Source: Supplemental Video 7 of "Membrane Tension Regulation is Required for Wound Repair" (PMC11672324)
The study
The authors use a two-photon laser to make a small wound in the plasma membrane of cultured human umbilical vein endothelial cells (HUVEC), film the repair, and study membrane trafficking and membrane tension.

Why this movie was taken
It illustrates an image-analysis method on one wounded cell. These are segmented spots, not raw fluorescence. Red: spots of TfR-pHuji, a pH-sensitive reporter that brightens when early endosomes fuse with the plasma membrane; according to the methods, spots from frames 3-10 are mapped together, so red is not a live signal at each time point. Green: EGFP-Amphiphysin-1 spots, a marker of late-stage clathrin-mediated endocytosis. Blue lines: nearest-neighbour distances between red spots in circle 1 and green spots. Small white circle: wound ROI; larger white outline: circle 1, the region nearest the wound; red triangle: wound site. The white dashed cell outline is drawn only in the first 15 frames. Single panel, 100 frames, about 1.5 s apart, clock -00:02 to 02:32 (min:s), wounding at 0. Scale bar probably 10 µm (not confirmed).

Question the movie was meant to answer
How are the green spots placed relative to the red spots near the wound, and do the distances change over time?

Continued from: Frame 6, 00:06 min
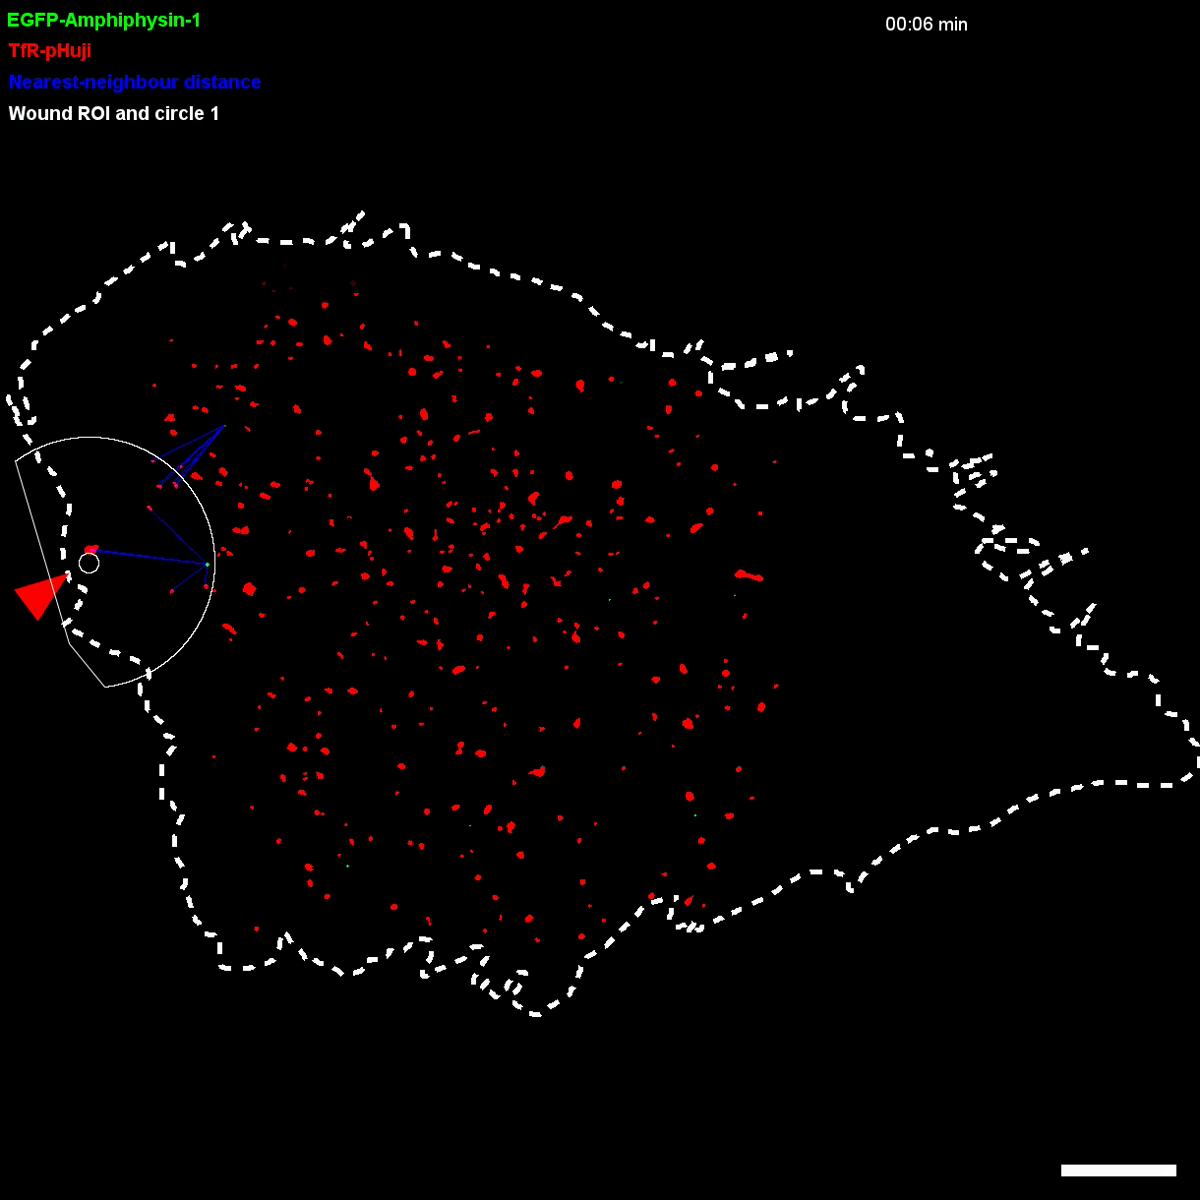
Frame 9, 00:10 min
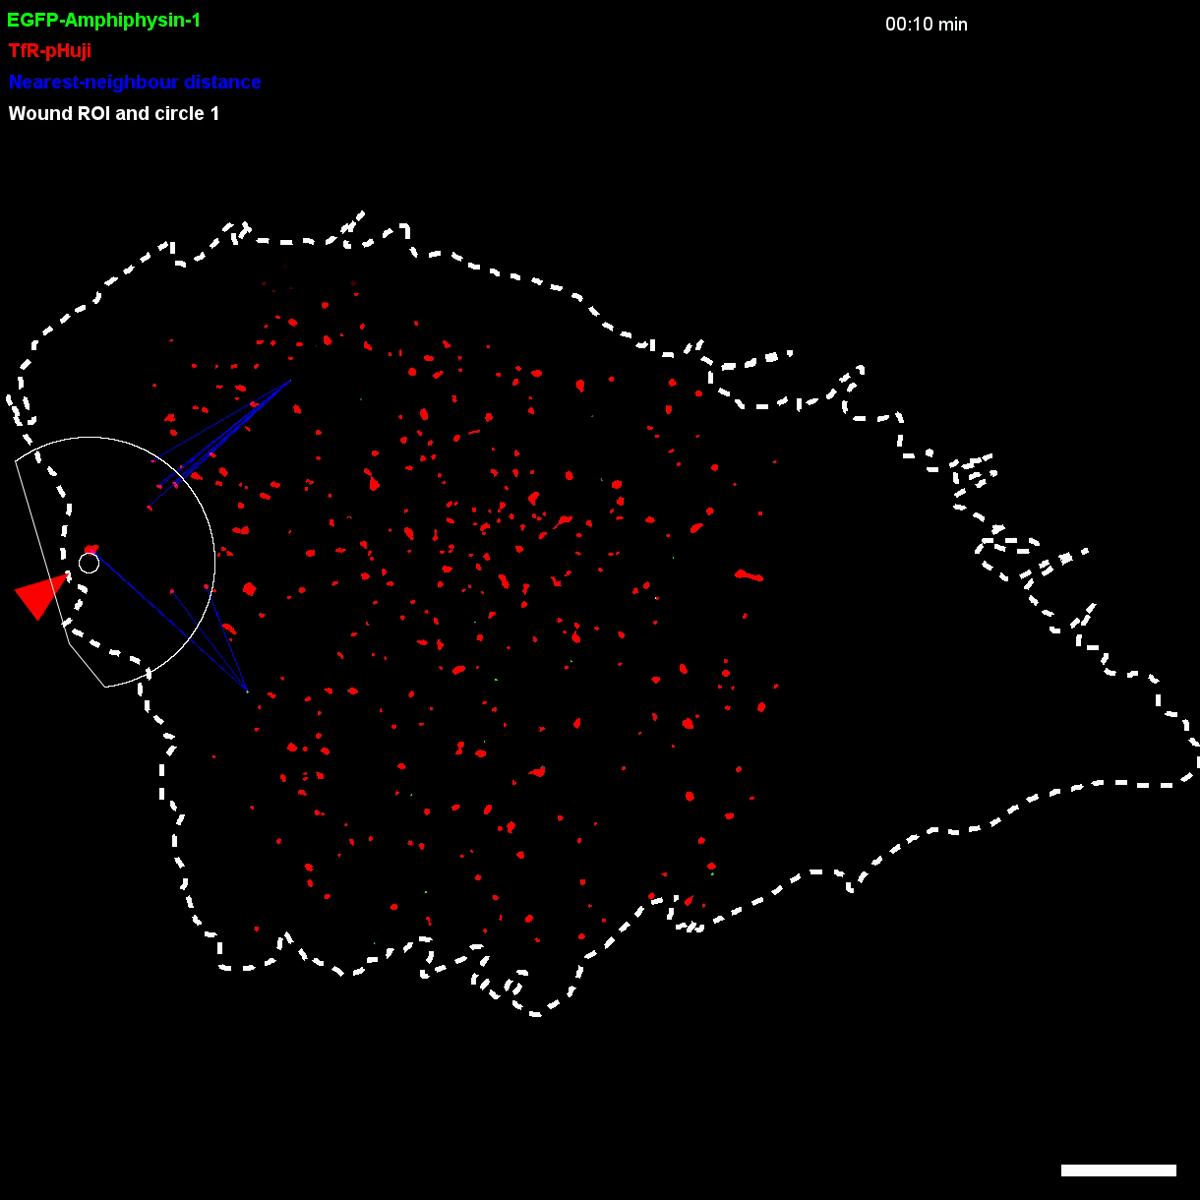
The late-stage endocytic site inside circle 1 did not last: its amphiphysin-1 spot was gone within about 1.5 s and no neighbours joined it, so the six-second appearance now looks like flicker rather than early recruitment. A single spot lay just outside the circle at nine seconds, about 2 µm from the lost one, and it too vanished. By ten seconds the TfR-pHuji sites divide between two faint spots in the cell body. The cluster beside the wound is nearly 1.7 circle radii from its partner, up from just under one.

About a dozen other spots are scattered through the cell, roughly twice the previous count but close to the number at four seconds, so a cell-wide rise is not established.

The window pooled for the fusion map is nearly over. If endosomes did add membrane near the wound, no sustained late-stage clathrin-mediated retrieval has been detected there yet. A lag is plausible, because pits generally need tens of seconds to mature.

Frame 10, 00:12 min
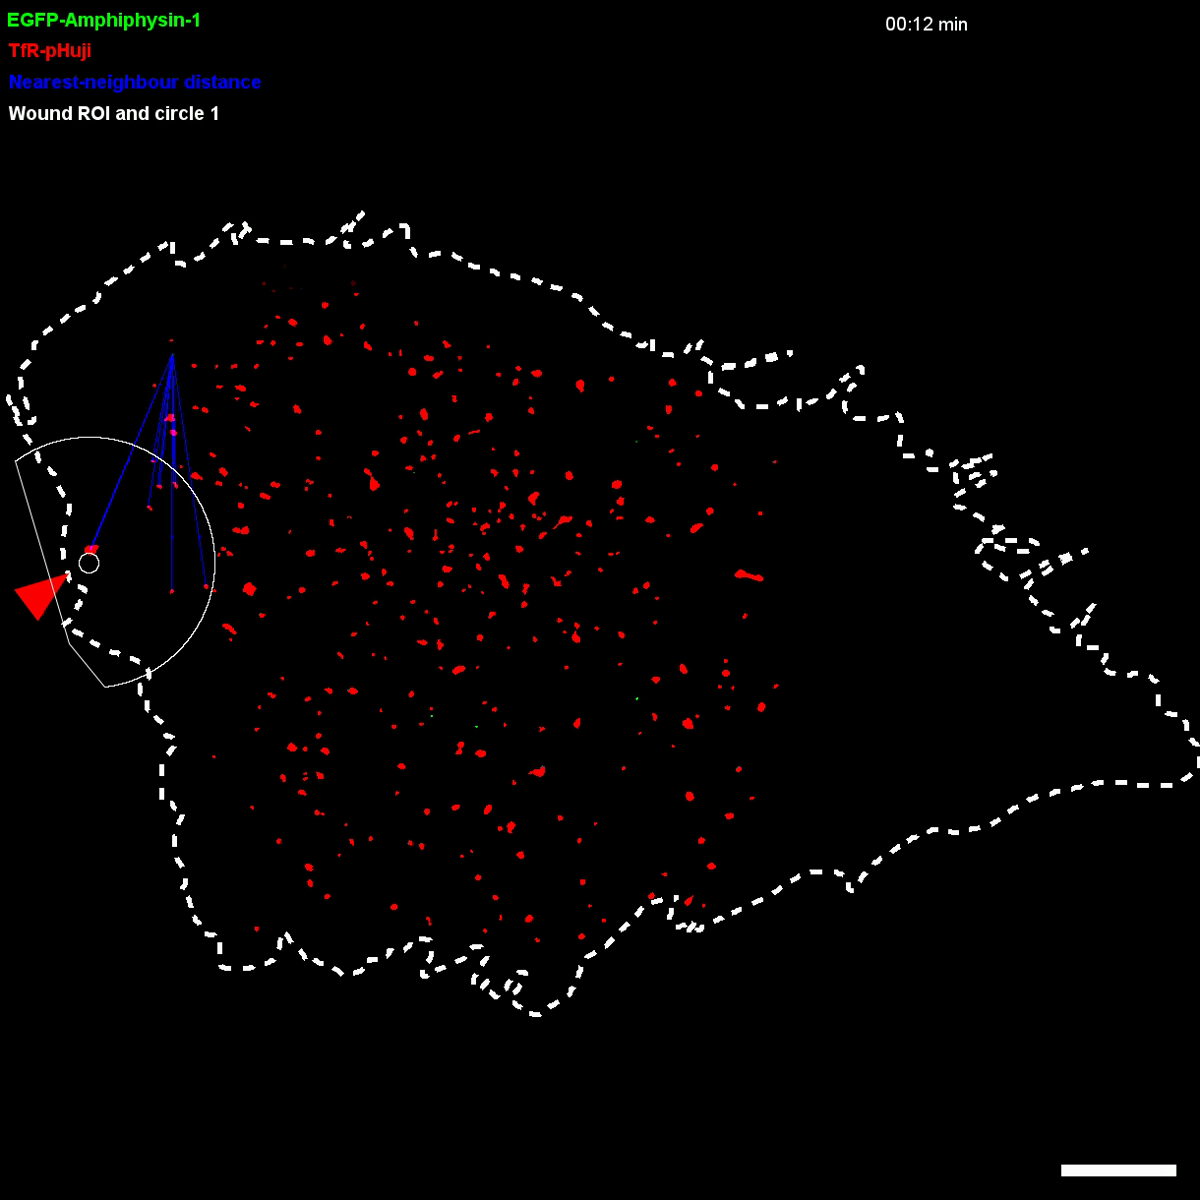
Twelve seconds after wounding, the endothelial cell still shows no late-stage endocytic site in circle 1. Both amphiphysin-1 partners from ten seconds have vanished, and every TfR-pHuji site there now pairs with one new spot well outside the circle, about 1.8 radii from the wound. Its arrival shortens the distances for sites on its side of the circle and roughly doubles them for two on the other, while the cluster beside the wound stays at about 1.7 radii. One spot's chance position would produce this split; recruitment to fusion sites should shorten distances more generally.

Only about four other spots are detected, down from about a dozen, so the earlier count was a fluctuation rather than the start of a cell-wide rise.

This is about the last frame pooled for the fusion map, which from here records past fusion. Any membrane endosomes added near the wound therefore has no detected late-stage clathrin-mediated retrieval yet, though pits started by the injury could still be immature and lack amphiphysin-1.

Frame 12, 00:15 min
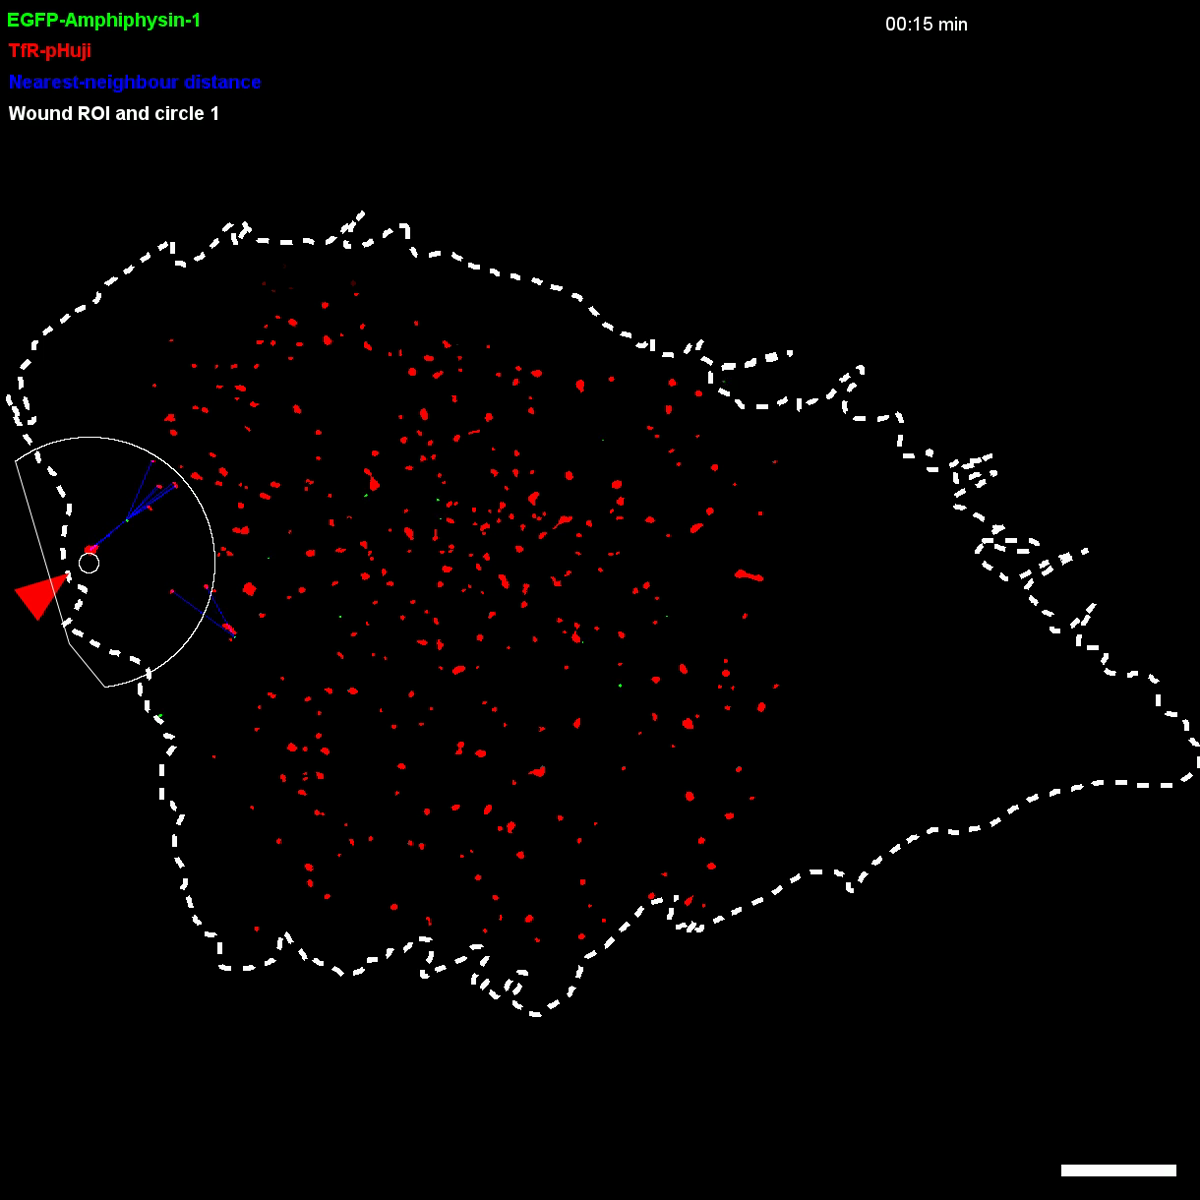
The wounded endothelial cell now shows its closest late-stage endocytic site to the injury since the wounding. One amphiphysin-1 spot lies inside circle 1, about half a radius from the wound, and another sits just outside, beside a TfR-pHuji site. Sites in circle 1 divide between them, and every distance is shorter than at 12 seconds. For the cluster beside the wound, the gap falls from about 1.7 circle radii to 1.2 at 14 seconds and 0.4 now.

That stepwise fall is not one pit moving inward: the successive partners are several micrometres apart, too far for a coated pit to travel in 1.5 s. Each is a separate assembly or detection.

General shortening fits recruitment better than the 12-second split did, and calcium or lowered tension could be helping existing pits mature. But about ten spots are now scattered across the cell, matching earlier peaks, so chance remains plausible. Persistence near the wound would strengthen the case.

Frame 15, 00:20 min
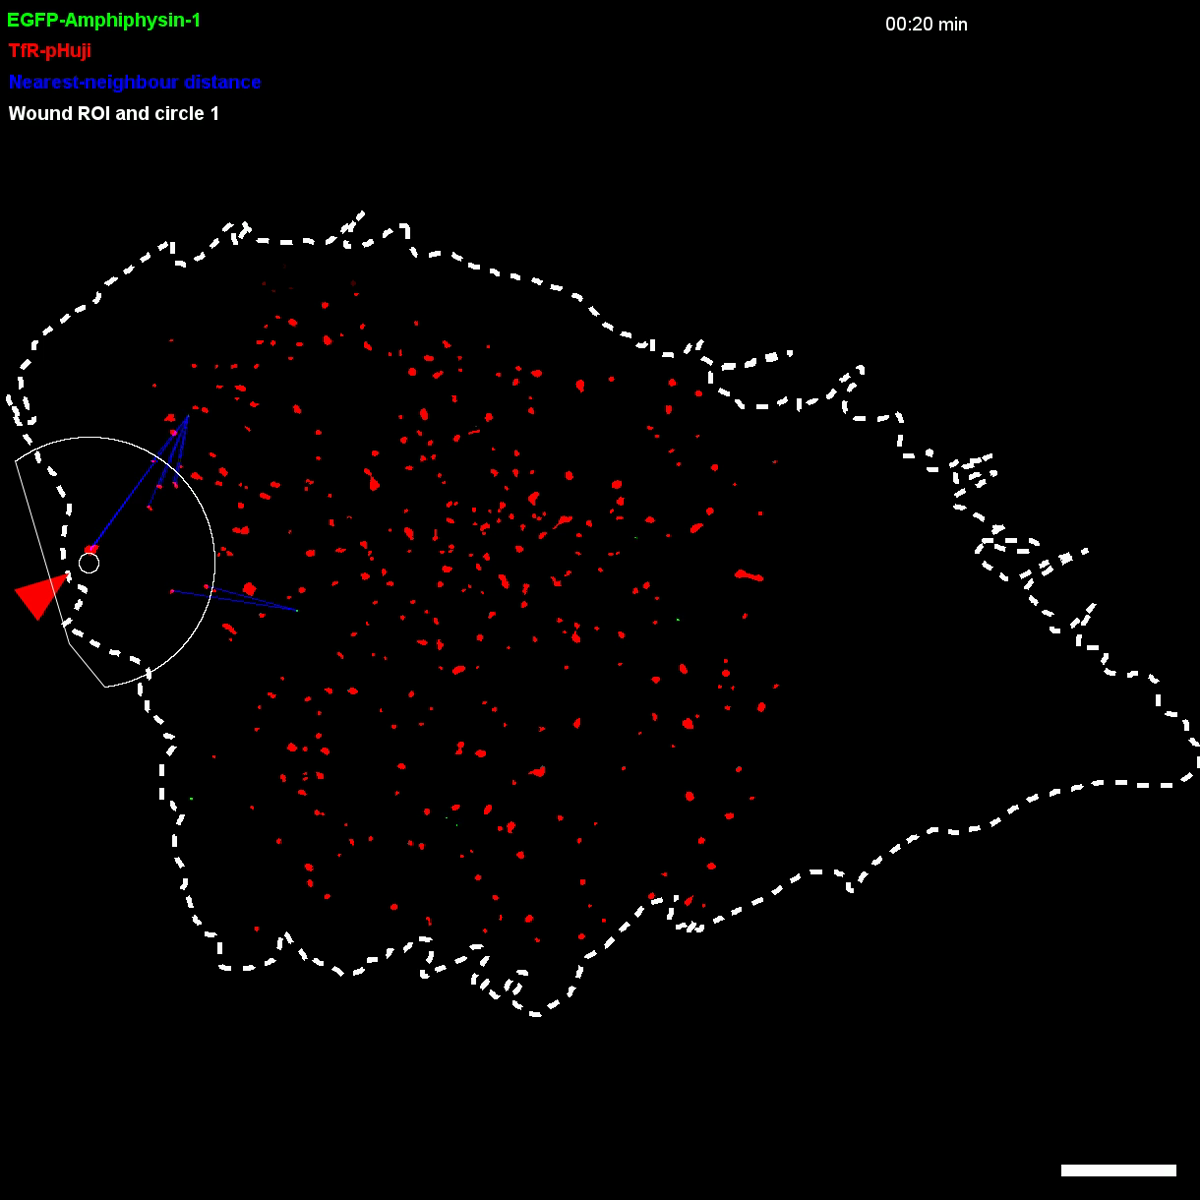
Twenty seconds after wounding, the endothelial cell has not sustained late-stage endocytosis near the injury. The amphiphysin-1 spot inside circle 1 at 15 seconds was gone by 17, and none has been detected there since, which weakens the case for recruitment. The TfR-pHuji sites now divide between two spots in the cell body outside the circle. The cluster beside the wound is about 1.3 circle radii from its partner, after 1.3 and 1.0 at 17 and 18 seconds, so the brief approach to 0.4 has reversed.

One detail hints at more than chance. The spot beside the TfR-pHuji site just outside circle 1 vanished at 17 seconds, then reappeared within about 1 µm at 18, before being lost again. It may be one weak assembly crossing the detection threshold, or repeated assembly at one patch of membrane.

Only about seven spots are detected across the cell, so there is no global rise. Pits started by the injury could still be maturing.

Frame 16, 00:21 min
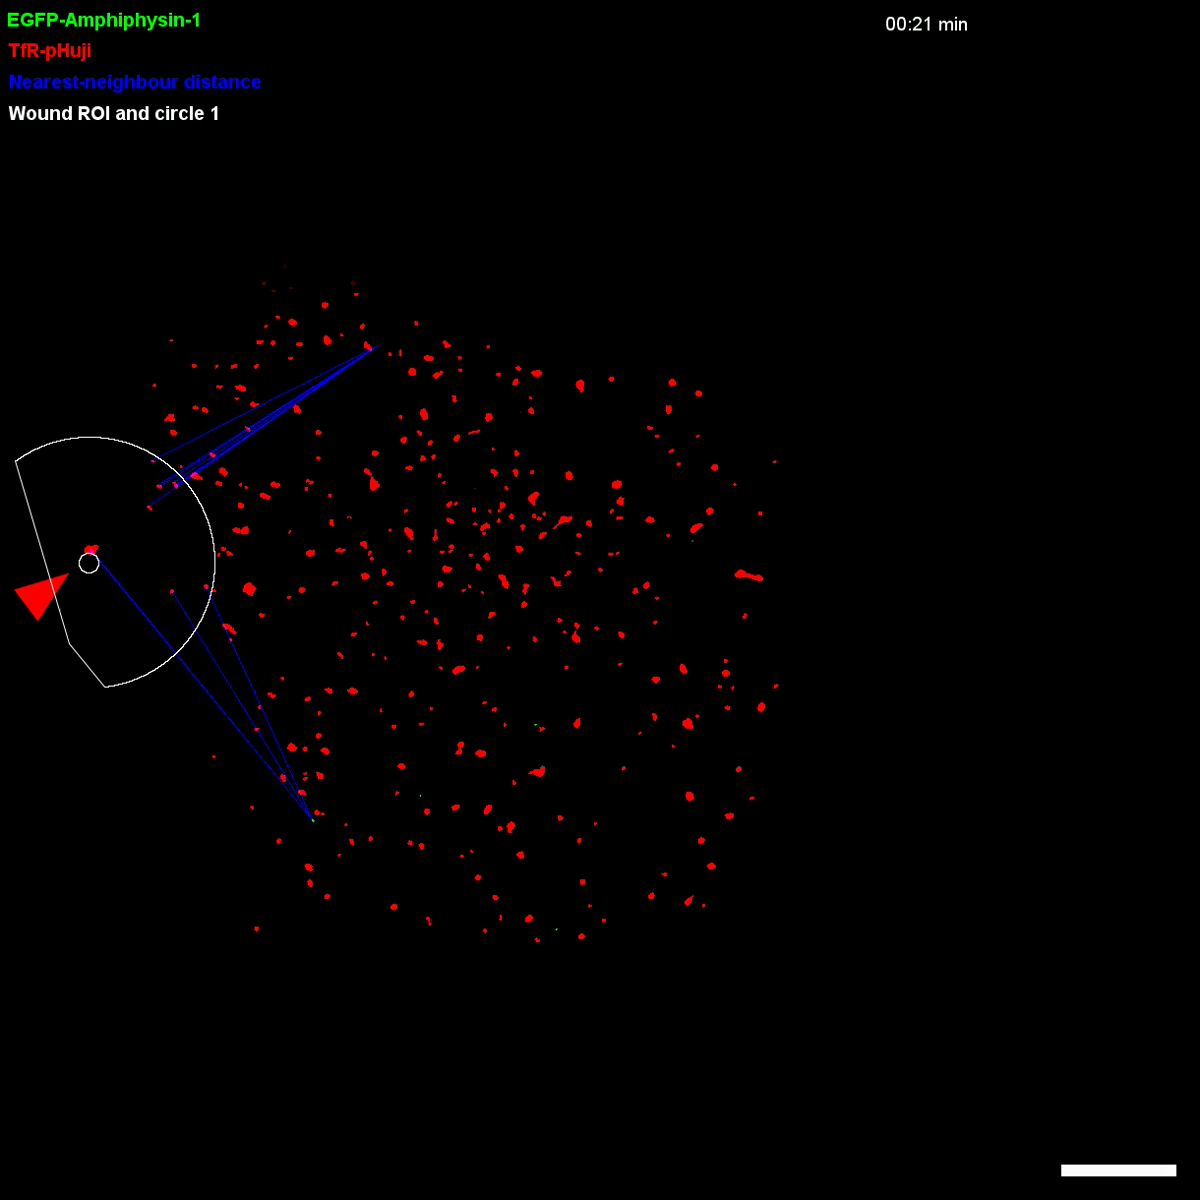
Twenty-one seconds after wounding, the endothelial cell has no detected late-stage endocytic site anywhere near the injury. Both amphiphysin-1 partners from 20 seconds have gone, and the TfR-pHuji sites in circle 1 now divide between two distant spots on opposite flanks of the cell body. All the distances lengthen; for the cluster beside the wound, the gap roughly doubles from 1.3 to about 2.7 circle radii, the longest so far.

Only about six spots are detected across the cell, so this could simply be chance loss of the closer ones, and one frame cannot show active exclusion from the wound region. A biological lag is also possible: in other cells, high membrane tension stalls coated pits before their necks narrow, which would delay amphiphysin-1 binding. Tension is not measured here, so that is a guess. The cell outline disappears because it is no longer drawn, not because the cell retracted.

